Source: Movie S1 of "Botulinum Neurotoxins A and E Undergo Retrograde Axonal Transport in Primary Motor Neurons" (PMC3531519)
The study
The authors apply fluorescent botulinum neurotoxins A and E, or their receptor-binding fragments (HcA, HcE), to cultured spinal cord motor neurons and film living cells to learn how the toxins enter and where they go afterwards.

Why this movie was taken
In ordinary cultures the site of toxin uptake is unknown, so primary mouse motor neurons were grown in microfluidic chambers, where axons pass through narrow microgrooves that separate cell bodies from axon endings. Fluorescent HcA was added to the axonal side only, for 30 min at 37°C in resting (non-depolarising) medium, then washed off. Time-lapse confocal imaging was done in the microgrooves. Single panel: grey is presumably the transmitted-light image; red is taken to be HcA (the caption gives no colour for this movie, but the companion movie shows HcA in red). Cell bodies are out of view on the right. The caption says one frame every 3 s (the general methods say 4 s); 21 frames. No scale bar or clock.

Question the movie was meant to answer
Is HcA seen in axons within the microgroove after being added only to the axonal side, and does it move, and if so how and in which direction?

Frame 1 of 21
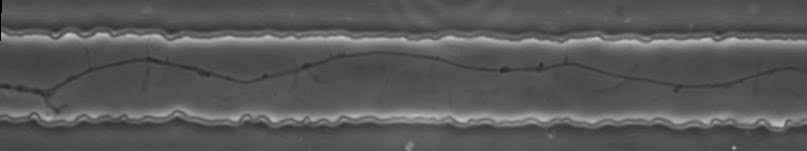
A motor neuron axon, or possibly a few bundled tightly together, threads the microgroove that joins its cell body, out of view to the right, to its endings on the left. It is intact and continuous, a thin process with small swellings that may hold organelles or cargo, and near its distal end a short side process branches off. The axon is far too long for diffusion to supply, so motors carry cargo along microtubules whose plus ends point toward the endings: kinesins mostly outward, dynein back to the soma.

HcA is the receptor-binding part of botulinum neurotoxin A, without the enzymatic domain. In other work it binds polysialogangliosides and the vesicle protein SV2, and enters terminals largely through recycling synaptic vesicles. Classically the toxin acts locally, cleaving SNAP-25 at the terminal, so whether it also travels is the question. Because HcA met only the axonal side and was washed off, labelled carriers in the groove would most simply mean distal uptake followed by transport; movement rightward would be retrograde.

At this moment no HcA signal is distinguishable along the axon, even in the close-up of its somatic end. Carriers may be absent from this stretch, or too faint to see. One frame cannot show transport.

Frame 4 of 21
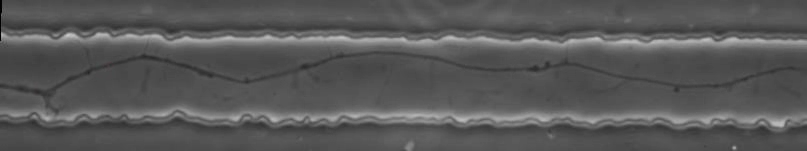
The axon is actively moving material, though not yet demonstrably HcA. A large swelling in its somatic half jumps toward the cell body within the first interval, then barely advances once it comes up against a neighbouring swelling, which itself creeps the same way. This fits a bulky organelle, perhaps a mitochondrion, late endosome or lysosome, pulled by dynein in a run and then slowed by crowding, opposing kinesins or tethering; transmitted light cannot identify it. Nearer the soma, a smaller organelle beyond a fixed swelling also advances toward the cell body along the next stretch, by shortening steps, so more than one cargo is moving retrogradely. A small swelling nearer the endings holds almost still, then seems to shift distally in the last interval, hinting that outward transport is also running. The earlier idea that swellings hold cargo is strengthened for those that move.

One faint HcA-like spot lies on the distal axon in the third frame only. It could be a labelled carrier passing through, or detector noise; without a second position it has no direction, so HcA transport remains unshown.

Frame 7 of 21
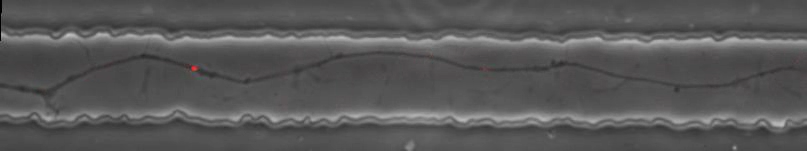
The axon is now carrying HcA toward the cell body. A bright HcA carrier appears beside the distal branch point, continues along the main axon, and within two intervals is past the next bend, always advancing somatically. Its second step is about twice its first, so it probably paused or moved slowly before a faster run. A fainter spot farther along takes one step the same way, supporting a second retrograde carrier, though with only two positions.

Directed steps this long rule out simple diffusion and fit dynein pulling a membrane carrier along microtubules. Since HcA was given only to the axonal side, uptake at or near the endings probably loaded these carriers; whether they are endosomes or other vesicles is not shown.

The bulky dark swellings move more slowly and carry no visible HcA. In the somatic pair the large swelling closes on its neighbour, merges with it in outline, then emerges on its somatic side, so it has probably squeezed past rather than stayed blocked. In the distal half another swelling begins to creep the other way, toward the endings. The axon therefore moves cargo in both directions, with HcA in separate, faster, retrograde carriers.

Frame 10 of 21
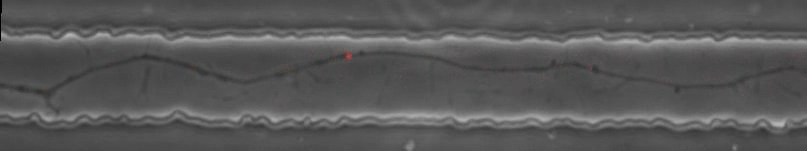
The axon keeps moving its bright HcA carrier toward the cell body, but the run is losing speed. Having rounded the next bend, the carrier covers about half as much axon in the second step as in the first, and only about a quarter of that in the third, never reversing. It passes a swelling that is creeping outward toward the endings, then slows further as it comes up behind a dark swelling that moves off somatically ahead of it. Crowding could be the brake, though dynein detaching or opposing kinesins would look the same. The faint traces left at its earlier positions are probably compression residue, not shed HcA.

The outward-moving swelling keeps going, which fits kinesin-driven transport running beside the retrograde HcA traffic. Nearer the soma, the pair separates: the swelling that was passed stays while the large one speeds up toward the cell body. A faint HcA spot reaches the pair, and weak signal then lies just behind the departing swelling. This is probably the second carrier continuing somatically, in line with its step in the previous stretch. It weakens my earlier claim that HcA travels apart from these organelles, but overlap this faint does not prove shared cargo.

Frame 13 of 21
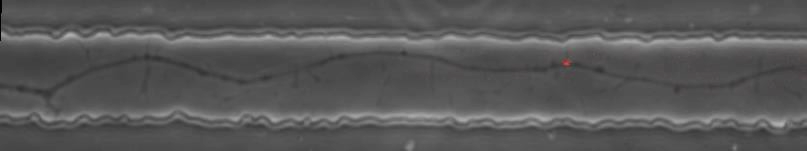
The axon resumes fast retrograde transport of its bright HcA carrier, so the slowdown was a pause within a processive run. The carrier overtakes the dark swelling ahead of it in the first interval, advances about as far in the second, then takes its longest step of this stretch and passes the stationary swelling of the former pair, without reversing. Dynein probably re-engaged, or the carrier switched microtubules. The axon must have room or parallel tracks for passing, unless these are separate axons in a bundle. Crowding may have delayed the carrier briefly, but it was no lasting block.

The overtaken swelling also moves somatically, at roughly a third to a quarter of the carrier's pace, then nearly stalls; the other member of the pair has slowed to a creep too. In the distal half two swellings approach each other across the bend: one creeps somatically while the other continues outward toward the endings. Opposite motion within one stretch fits dynein and kinesin cargoes sharing the axon, and supports HcA travelling separately from these bulky organelles, at least for the bright carrier. A faint spot nearer the soma appears in one frame only, too little to confirm the second carrier.

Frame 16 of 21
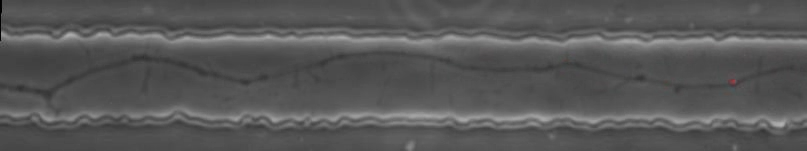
The axon now carries its bright HcA carrier toward the soma in one sustained run: two nearly equal steps, then one about a quarter longer, with no pause or reversal. This fits dynein staying engaged on the microtubules. If the groove is about 10 µm wide, a common design (PMC2426917) but not stated here, the speed is roughly 2-3 µm/s, plausible for fast retrograde transport.

The carrier comes alongside the somatic member of the former pair in the first interval, with a step about 40% shorter than the one before, so some slowing by crowding is possible there. It later passes a fixed swelling nearer the soma on its longest step of this run. Bulky material can therefore be near the path without acting as a barrier.

That former pair member jumps somatically as the carrier goes by, but less far, then stalls near a faint side process. The swelling overtaken earlier also makes one jump and slows. At the distal bend the two approaching swellings meet and overlap, then part again, one staying somatic to the bend and one moving outward; which is which cannot be told. These organelles move in brief runs between stalls and in both directions, supporting transport separate from HcA. The faint signal left at the bend stays put, consistent with image residue.

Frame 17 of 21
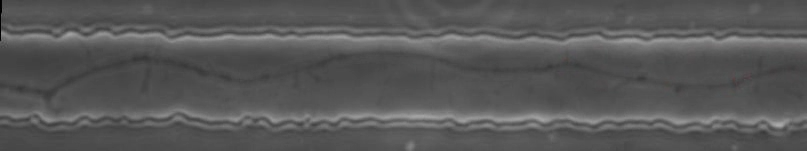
The axon's bright HcA carrier has dimmed almost to nothing, and because the whole axon blurs in the same frame, a brief loss of focus of the field is the most likely reason. The compact spot is gone. A weak smear remains at its last position, probably compression residue, and a second faint patch lies slightly farther along the axon toward the cell body. If that patch is the carrier, it moved only about a quarter of its recent step, so dynein may have paused again. If the earlier pace continued, it would now be close to the somatic edge of view, where no clear spot is visible, or already past it; this interval cannot decide. Sudden release of HcA or bleaching is less likely, since defocus already explains a one-frame loss, but is not excluded.

The fixed swelling it passed and the former pair member stay in place, so these bulky organelles are still stalled and are not following it. Finer movements elsewhere on the axon are hard to judge through the blur.

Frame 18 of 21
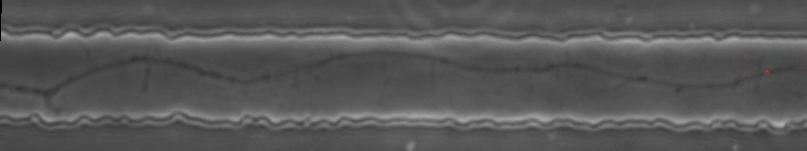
The axon still carries its bright HcA carrier toward the soma, but slowly. The compact spot has returned, now just somatic to a faint side process. This makes exit from view in the last frame unlikely and argues against HcA release or bleaching. The faint patch seen then was probably the carrier, dimmed by a brief shift out of focus. On that reading it advanced slightly farther this time than in the previous interval, yet the two steps together cover only about 60% of one earlier fast step.

Dynein has therefore probably gone through another slow phase, with brief detachment, opposing kinesins or a change of microtubule as possible causes; the movie cannot separate them. A different carrier entering from the somatic side is possible, since the spot was faint for one frame, but continuity along the same path makes this less likely.

The swelling passed earlier stays where it was, so it is not being towed with HcA.

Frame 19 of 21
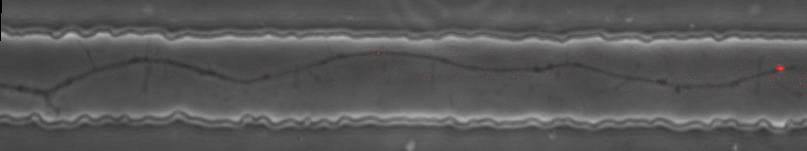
The axon is still moving its bright HcA carrier toward the soma, but at the slow pace of the last two intervals, about a quarter of a fast step. Three short forward steps with no reversal look less like a full stall than dynein pulling against drag, opposing kinesins or repeated detachment. The carrier is compact and much brighter again just as the whole axon comes back into focus, so its brightness probably reports focus rather than more HcA; fusion with another HcA-loaded carrier is possible, but none is seen joining it.

Well behind it, a dark swelling, probably the former pair member, breaks its stall and jumps somatically, going farther than the HcA carrier this interval and nearing the fixed swelling ahead. Another swelling, farther back toward the stationary one, also steps somatically. These jumps are only about a third of a fast HcA step, so bulky organelles outpace HcA here only because its carrier has slowed. Organelles well behind advancing while the carrier dawdles argues for separate transport and against a general failure of dynein in the axon.

A faint HcA-like spot farther back on the axon could be a following carrier, but one frame cannot show movement.

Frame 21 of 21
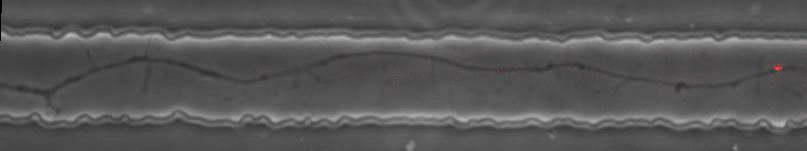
The axon has now stopped its HcA carrier: after three short forward steps it makes no further progress, and its small drift back toward the endings is less than its own width, too little to call a reversal. My reading of continued pulling against drag at frame 19 therefore describes a carrier slowing into a pause. Dynein may be balanced by kinesins, or the carrier tethered; the bright, compact signal argues against HcA release.

Transport continues elsewhere in the axon. The former pair member reaches the fixed swelling and bunches with it, while farther back another swelling closes on its neighbour, and one then appears to jump somatically past the bend. The pause is thus local to the carrier. The faint spot of frame 19 vanishes, so a follower is unconfirmed.

Overall, the movie shows HcA moving retrogradely in fast runs broken by pauses, consistent with uptake distally. It does not show arrival at the soma, the carrier's identity, or transport of active toxin.

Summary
The axon links endings to a distant soma, so motors must carry cargo along its microtubules. At the start (0 s, at 3 s per frame) no HcA is visible and bulky organelles are already moving in brief jumps. A bright HcA carrier appears near the distal branch point at about 12-18 s and heads toward the soma. It slows behind a dark swelling by 27 s, then resumes, overtaking that swelling and others by 36-45 s. Its moving intervals span roughly 2-4.5 µm/s if the groove is 10 µm wide, which is assumed; including slow phases the mean is about 2.4 µm/s, or 1.8 at 4 s per frame. Signalling endosomes in cultured motor neurons average about 1.4-1.9 µm/s, with pauses (PMC7054680). At 48 s it dims as the whole axon goes out of focus, reappears, advances in short steps, and from 54 s makes no further progress, short of the edge of view. Long directed runs rule out simple diffusion and fit dynein, though no motor was tested. Bulky organelles are slower and mostly move somatically between stalls, but one creeps outward for most of the movie, so transport is bidirectional. They keep separate timing, so HcA probably rides a different membrane carrier.

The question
Yes: HcA is seen in the axon within the microgroove, and it moves retrogradely, toward the cell bodies, in fast runs broken by slower phases and pauses. The movie answers presence and direction clearly for one bright carrier: frames 7 to 16 show the main advance, frame 10 the slowing, and frames 18 to 21 the short steps and final stop. A second, faint carrier supports the same direction, with three clear positions (frames 6, 7 and 9) and a probable one in frame 10, each nearer the soma. No HcA carrier was seen moving anterogradely. Distal uptake is inferred from adding HcA on the axonal side only. Entry site, carrier identity, motor, arrival at the soma and transport of active toxin are not shown.

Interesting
1. The HcA carrier passes several bulky swellings, stationary or moving either way (frames 8-16). It takes one of its longest steps past a stationary one (frame 13), yet its step shortens as it comes alongside another (frame 14). The axon may offer parallel microtubule tracks, or the process may be a bundle. Passing is clear; the cause, and any effect of crowding, is not. Super-resolution or electron microscopy of tubulin and membranes would tell, with mitochondrial or lysosomal dyes to identify the swellings.

2. The carrier slows twice, and the second time beside a faint side process (frames 17-21). This could mark a branch, microtubule ends, tethering or kinesin opposition. Other organelles keep moving meanwhile, so the pause is local. The slowing is well supported, but a link to that site is a guess from one carrier. Tracking many carriers with labelled microtubule ends, and with dynein or kinesin inhibited, would test it.

3. Only one bright carrier, and probably one faint one, travels this stretch in a minute. Resting endings may load few carriers, with very different amounts of HcA, or most may be too dim to see. Confidence is low. Counting carriers and calibrating brightness in resting versus depolarised cultures, with blocked SV2 binding as a control, would help.

